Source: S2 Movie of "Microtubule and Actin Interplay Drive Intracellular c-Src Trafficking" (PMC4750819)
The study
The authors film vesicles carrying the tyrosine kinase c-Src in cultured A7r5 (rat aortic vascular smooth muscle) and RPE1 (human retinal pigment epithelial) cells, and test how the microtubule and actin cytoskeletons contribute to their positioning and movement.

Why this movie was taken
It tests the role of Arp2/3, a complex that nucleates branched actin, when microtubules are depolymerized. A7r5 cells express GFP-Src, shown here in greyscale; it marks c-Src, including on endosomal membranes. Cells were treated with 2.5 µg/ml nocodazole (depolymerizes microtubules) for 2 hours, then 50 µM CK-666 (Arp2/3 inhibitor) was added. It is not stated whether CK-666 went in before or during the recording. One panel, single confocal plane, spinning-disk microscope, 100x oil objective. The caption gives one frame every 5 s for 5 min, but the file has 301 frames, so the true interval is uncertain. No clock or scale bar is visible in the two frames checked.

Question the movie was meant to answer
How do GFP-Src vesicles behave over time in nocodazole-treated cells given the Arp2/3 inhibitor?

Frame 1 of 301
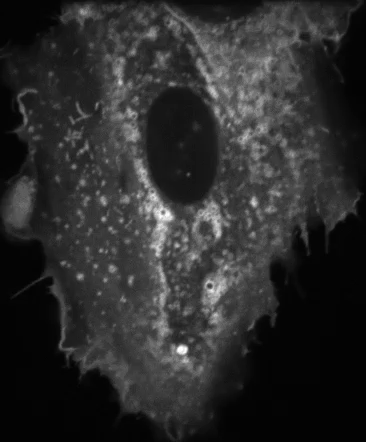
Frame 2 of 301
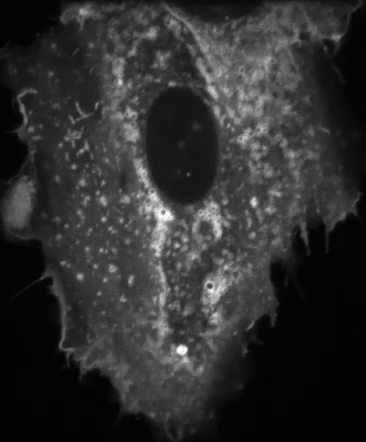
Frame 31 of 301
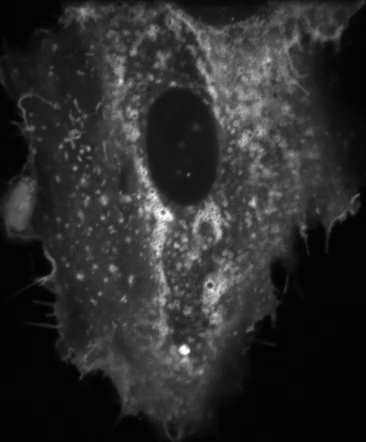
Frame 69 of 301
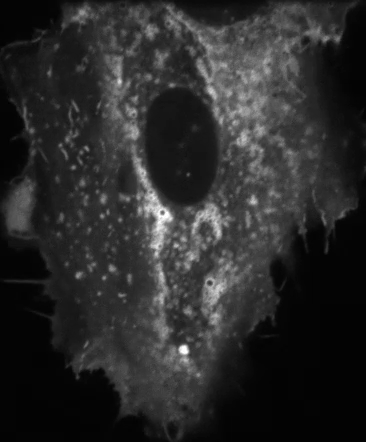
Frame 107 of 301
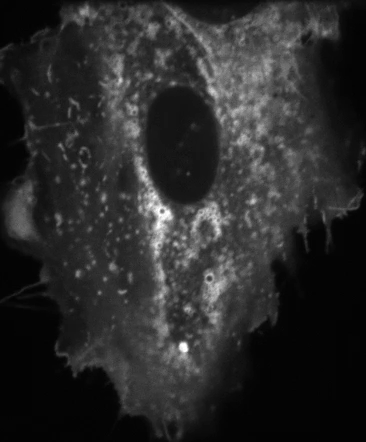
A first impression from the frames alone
Graded creep of separate Src compartments toward or along the nucleus without microtubules. Seen: the dark-centred compartment below the nucleus moves toward it by roughly 14-15% of nuclear length over the movie. The bright tail body moves the same way by roughly 6%, and the small compartment on the nuclear rim by a few percent, while the nucleus and outer tail margin move much less. The drift is gradual and the speeds differ, so stage drift or rigid shift does not explain it. Inference: slow actomyosin flow, recoil after nocodazole-induced contraction, or a few nocodazole-resistant microtubules could supply the direction. Speed is greatest at the middle compartment, not at the tail tip, so the flow may converge below the nucleus.

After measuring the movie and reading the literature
Cell contents creep and shear past the nucleus
In one cell with microtubules depolymerized and the branched-actin builder Arp2/3 inhibited, Src-marked compartments and the material around them creep slowly together, upward below and left of the nucleus and downward to its upper right, while the nucleus hardly moves.

The tests that would identify the cause cannot be run here: there is one cell, no myosin, actin or tubulin marker, no myosin inhibitor, no z-stack and no comparable whole-cell control. What follows is a description of motion in that cell, with an inferred cause.

The authors cite this movie as showing that CK-666, given after nocodazole, blocks c-Src trafficking. The first reader saw three compartments creep toward or along the nucleus at different speeds. All three do. Relative to the nucleus they moved 14.1%, 5.3% and 3.6% of a nuclear length, against 0.3% for a dot inside the nucleus and noise near 0.1 px.

They are not alone. Of the puncta that could be followed through all 301 frames, 28 of 29 below the nucleus moved up, and 6 of 6 above-right moved down. To the right, 7 of 8 moved down. Tracking backward from the last frame agrees. Texture around the masked compartments moves too, fully for the rim compartment, more than the tail body itself, and about two thirds as far as the dark-centred compartment. Much of the creep is therefore collective, and the dark compartment has an excess of about 6 px whose cause is open.

'Toward the nucleus' is too simple. The interior shortens along the cell's long axis but not across it. On the upper left, 8 of 9 puncta move up, away from the nucleus, and the right side slides past it. The nucleus does not turn. I withdraw uniform convergence, which I first favoured.

Stage drift is excluded by the opposite directions. Focus or thickness change does occur: detail below the nucleus falls by half and the left lamella dims. It does not follow the motion in time, since detail falls most in the first third, when the motion is slowest, and is nearly flat in the last, when it is fastest. The nuclear section and the vacuole ring keep their size. It may still contribute.

Actomyosin contraction or flow after microtubule loss is the likeliest cause, at about 55%, because microtubule loss raises Rho-driven contractility elsewhere (PMC2705188). Constant cell area, missing lateral compaction and unequal onset count against a simple contraction. Repositioning of the cell body or residual microtubules remain possible.

None of the paper's four figures shows this experiment, and the other movies cannot test it. Collective organelle movement in a deforming cytoplasm is known (PMC7759381). The practical point is modest: in this cell, vesicle displacements should be corrected for background motion before trafficking is called blocked.

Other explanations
1. Stage drift or rigid shift: excluded; opposite signs on different sides after registration on the nucleus.
2. Focus change, tilt or thickness change (about 12% as main cause). For: fine detail below the nucleus falls steadily, 0.229 to 0.116, upper right gains 0.125 to 0.217, left lamella dims 63 to 29 against nucleus 24 to 19. Against: nuclear section 6559 to about 6470 px and nuclear edge slope not reduced (0.41 to 0.50); the ring keeps a 4 px radius; timing mismatch: detail falls most in frames 1-100 (0.229 to 0.165), when the motion below is slowest (-1.15 px), and is nearly flat in 200-301 (0.129 to 0.124), when it is fastest (-3.25 px). No z-stack, so not excluded as a contributor.
3. Whole-cell repositioning, turning of the cell body or elastic recoil, without contraction (about 20%): fits the shear and the constant area. The filopodia that replace a smooth lower-left edge at frames 19-26 might mark drug action, but the time of addition is not stated.
4. Residual microtubules with dynein (about 8%): could explain the dark compartment's excess of about 6 px over its surround (-5 px patches to its right, -10 to -13 to its left). Smooth sub-pixel steps argue against motor runs; no tubulin marker.
5. Local shear or other active force on the dark compartment: not exclusive; excess measured, cause open.

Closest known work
Nearest opened: PMC7759381, organelles, ER and F-actin co-moving as a deforming gel driven by actomyosin and dynein in frog egg extract. Same: graded co-movement. Different: egg extract, microtubule asters present, markers and inhibitors used. PMC2705188 (opened): nocodazole activates RhoA and contraction; no organelle displacement field in the passages read. PMC3098849 (opened): actin needed for endosome movement toward the perinuclear region, hardly any endosome movement in nocodazole; individual HeLa endosomes. Abstracts only: PMC7399486, PMC11217342. Recalled, not verified: ER retraction after nocodazole; chiral actin swirling in spread cells. Left as new: a measured displacement field of the Src-marked interior in one nocodazole plus CK-666 cell, and the point that 'blocked' vesicles still drift collectively.

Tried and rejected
Uniform convergence on the nucleus (my first reading): withdrawn; no lateral compaction, two of eight sectors move outward, directly above is mixed by PIV, and the right side slides past. Pure rotation: rejected; tangential motion is clockwise but large only at right and upper right (+6.6, +7.8 px; left +0.2) and the nucleus does not turn. Pure passive carriage of the dark compartment: rejected on its 6 px excess. Flow peak at the middle compartment: highest speed is there, but the compartment itself raises the local estimate. Physical speed: not given; pixel size and frame interval are uncertain. Comparison with S1, S3, S4, S5: uninformative crops. One tracking run returned no output and was repeated.

